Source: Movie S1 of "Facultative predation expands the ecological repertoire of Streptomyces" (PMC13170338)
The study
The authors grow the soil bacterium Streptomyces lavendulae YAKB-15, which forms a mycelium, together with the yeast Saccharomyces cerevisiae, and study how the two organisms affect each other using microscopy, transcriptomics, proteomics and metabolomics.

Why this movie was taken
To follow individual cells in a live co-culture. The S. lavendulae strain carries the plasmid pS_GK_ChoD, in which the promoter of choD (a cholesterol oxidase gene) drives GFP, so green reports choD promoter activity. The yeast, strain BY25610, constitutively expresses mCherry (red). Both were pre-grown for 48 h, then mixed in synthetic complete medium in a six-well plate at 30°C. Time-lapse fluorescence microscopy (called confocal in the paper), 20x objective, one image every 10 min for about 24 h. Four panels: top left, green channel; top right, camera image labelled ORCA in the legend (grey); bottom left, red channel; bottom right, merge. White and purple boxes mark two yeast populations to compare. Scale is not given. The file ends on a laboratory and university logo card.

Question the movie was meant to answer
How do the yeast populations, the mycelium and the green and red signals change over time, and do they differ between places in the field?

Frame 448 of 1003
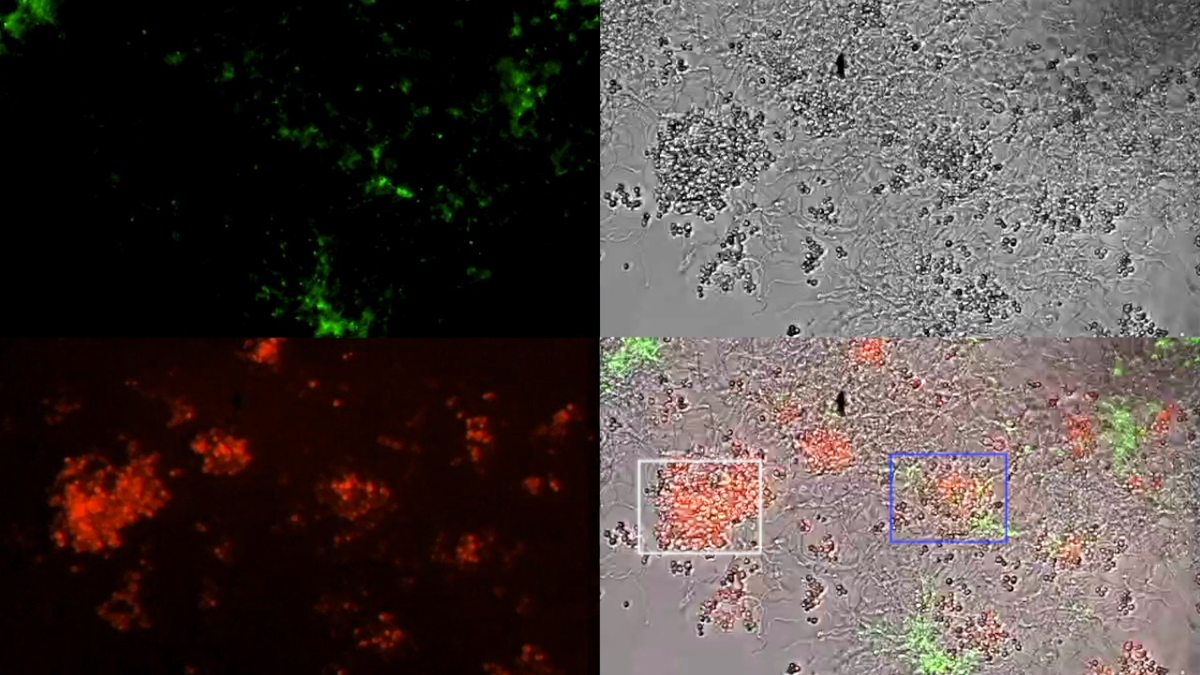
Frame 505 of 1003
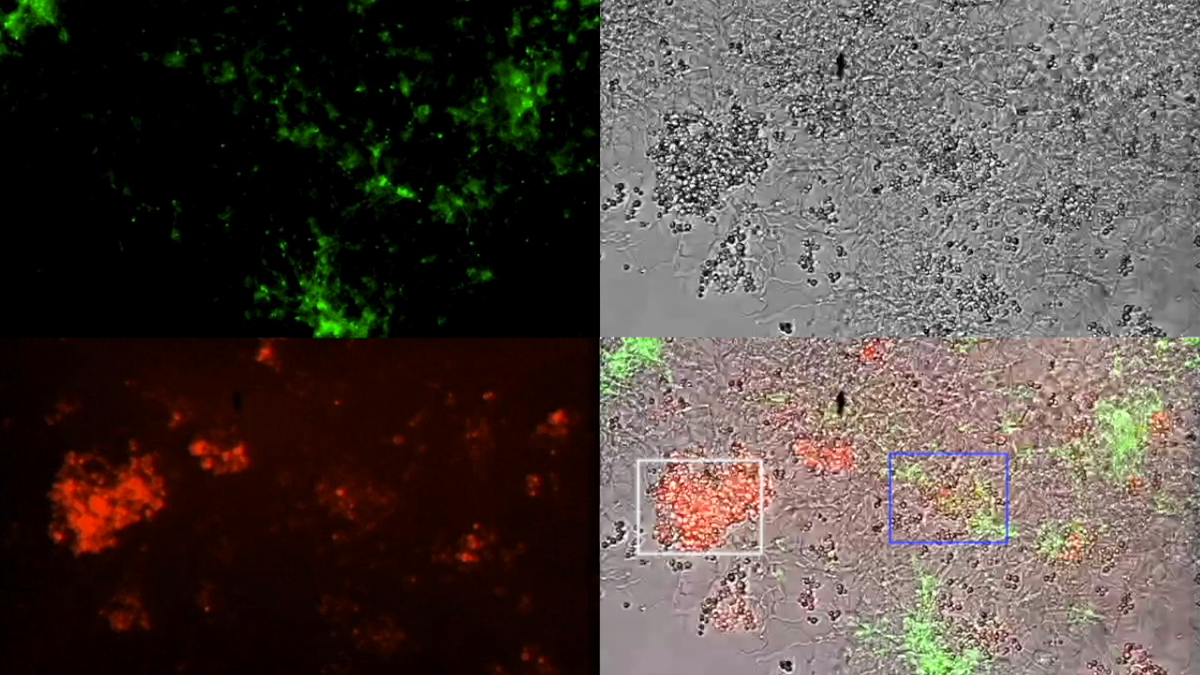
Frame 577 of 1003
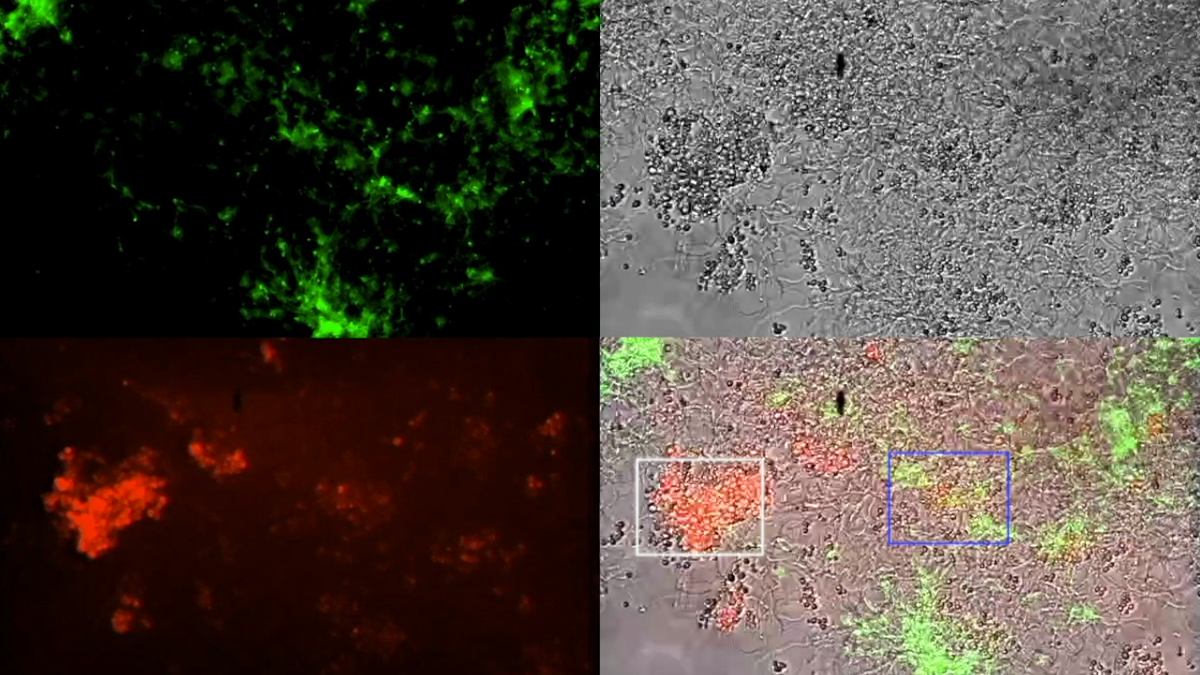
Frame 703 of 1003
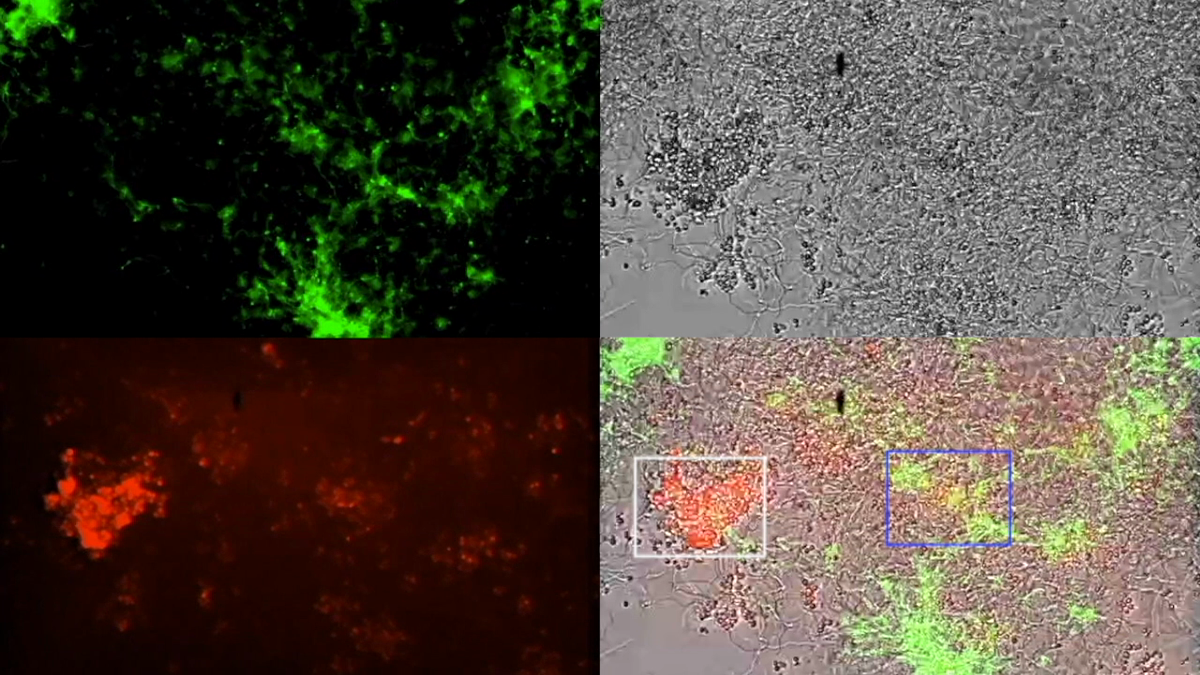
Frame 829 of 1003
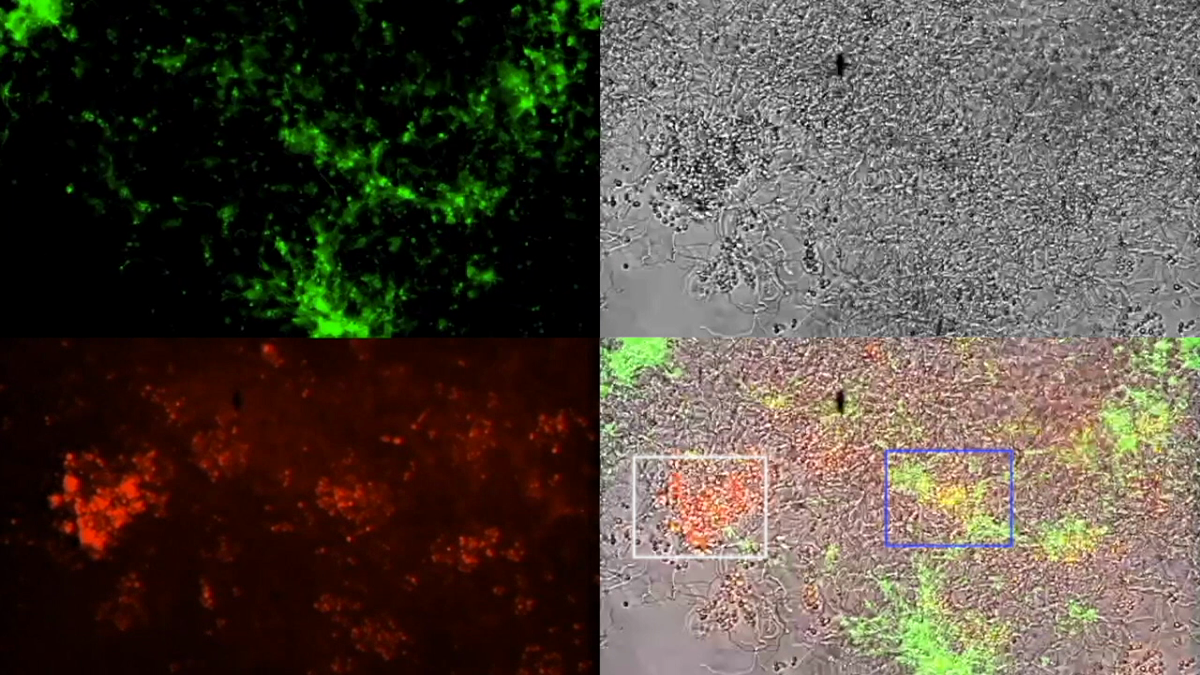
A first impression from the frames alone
A large cluster loses mCherry from its rim while its core keeps gaining it. Seen: the core brightens while most other yeast fade, dark cell bodies remain around a receding fluorescent core, and the core later breaks into bright and dim single cells. Established: dense yeast colonies develop internal gradients. Inference: outer cells may absorb or degrade a bacterial toxin and so shield inner cells, which is the opposite of what simple nutrient or oxygen shortage in the core would produce. This resembles collective protection and could make survival depend on cluster size.

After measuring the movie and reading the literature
Big yeast clump fades late and patchily
In one filmed field of yeast mixed with Streptomyces, the largest of 47 yeast clumps lost its red signal in patches (3 of 8 edge sectors fell while 5 rose), so the idea that dying outer cells shield the core is not shown, although larger clumps did tend to stay red longer.

The test that would settle the cause cannot be run: the files hold no yeast-alone movie, viability stain, stack or second field. What follows concerns one field.

The first reader saw the white-boxed cluster lose red from its rim while its core gained, and proposed that outer cells absorb a toxin. Part of this is there. A lower-left edge patch falls from 92 to 10 units in about 200 minutes while its cell bodies stay, with a sharp border to bright neighbours. Fixed debris rules out drift. The core rises at least a quarter.

But the rim as a whole does not recede. Of eight rim sectors three fall and five rise; three fall in all nine combinations of rim width and end frame. The outer ring does not fall while the core gains, and both decline after about 1,070 minutes. Against this, depth has a weak early effect (rho 0.22), and two of ten other large clusters do retain red with depth.

The likeliest reading, by inference, is cell-by-cell loss seen through a pile of yeast with a low-NA, LED-lit instrument. Contact with choD-active mycelium is not a complete account: two falling sectors gain green, but one rising sector gains more, and 26-31 of 47 clusters halve before their green appears. GFP-negative hyphae could still touch them. Starvation or reduced promoter output remains open.

One lead survives in part. Larger clusters hold red longer: partial rho 0.44-0.52 in 46 clusters without the white one, after brightness, mycelial cover and position. It is not significant among the 14 larger clusters, and clump thickness was not measured.

The paper's Fig. 1B plots the whole cluster's red rising then falling, with green rising, though the legend calls it unaffected. Figs. 5, 6 and S1 add nothing on rim or size. The ingredients are known: dead yeast absorb filipin and dead cells protect survivors from amphotericin B, clumping yeast tolerate amphotericin better, biofilm survivors scatter randomly, and this strain makes filipin III. What is left as new is a within-field size correlation of untested cause.

Verdict: observation partly confirmed, shielding not supported, a modest lead on clump size. Movie S2 is a crop of this field, so there is no independent repeat.

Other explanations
1. Outer cells absorb an antifungal and shield inner cells: about 12%. For: area-duration correlation, 2 of 10 clusters with depth retention, the strain makes filipin III and pentamycin, dead yeast absorb filipin. Against: 5 of 8 rim sectors rise; no significant size trend among 14 larger clusters; the white cluster's rim outlasts small clumps by hours, partly through core glow (24 units at 3-6 px outside against 64 in the rim at frame 635).

2. Contact killing, as in the paper: likely contributes, not sufficient on GFP evidence. For: 2 of 3 falling sectors gain GFP. Against: the 270 deg sector gains GFP and rises; the lower-left patch has none; 26-31 of 47 clusters (33 of 47 by core on fixed masks) halve 50 min or more before their green crosses threshold; GFP onset does not predict half time (rho -0.16 to -0.24, p 0.11-0.30). GFP reports choD, not hyphae, so contact itself is not excluded.

3. Starvation, lower TEF-promoter output (genotype), or bleaching: about 15% as main cause. A uniform process does not predict neighbouring cells diverging, but no yeast-alone movie exists to exclude it.

4. Focus, drift or splice: under 3%.

5. Late red partly not mCherry: plausible. Late round cells are yellow in the merge, and red haze rises over the mycelial region (16 -> 40) but little in the yeast-poor corner (11 -> at most 17).

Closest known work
Nearest opened: PMC8597739: a dead S. cerevisiae cell absorbs about six times more filipin than a living one, and dead cells protect survivors from amphotericin B. Same antifungal class, including filipin made by this strain; differs in using suspensions, no bacteria, no clumps.

PMC8971432 (opened): clumping yeast resists amphotericin B and other stresses better than its amn1-deleted unicellular form. Same direction as the size effect; differs in bulk growth curves, no predator.

PMC4258017 (opened): amphotericin B kills most biofilm cells and survivors are randomly distributed. Resembles the mosaic here; differs in added drug and confocal imaging.

PMC13170338 (source, opened): contact predation, no size or rim analysis in the passages read.

PMC2703716 (FLO1; not available) is known only as cited in PMC8597739. PMC13582009 seen as an abstract only.

Left as new: a size-duration correlation within one live Streptomyces-yeast field (47 clusters), with mechanism untested.

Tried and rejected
A radial front: not supported by rings, sectors or depth in the white cluster, robust to rim width and end frame. Drift and focus: rejected. GFP contact as sole cause: not supported. Distance to late GFP: rho -0.5 for 635 -> 875, meaning points near GFP lose less red; this goes against contact killing, but is not trusted because late yellow cells suggest signal in both channels. Fixed-mask size test: small clumps can move off the mask, so it was repeated with wider territories, and the correlation weakened. Checks failed on script errors and were rerun as a check. Corrected from my first draft: the 180 deg sector is 67 -> 50 and the 270 deg sector 89 -> 97.

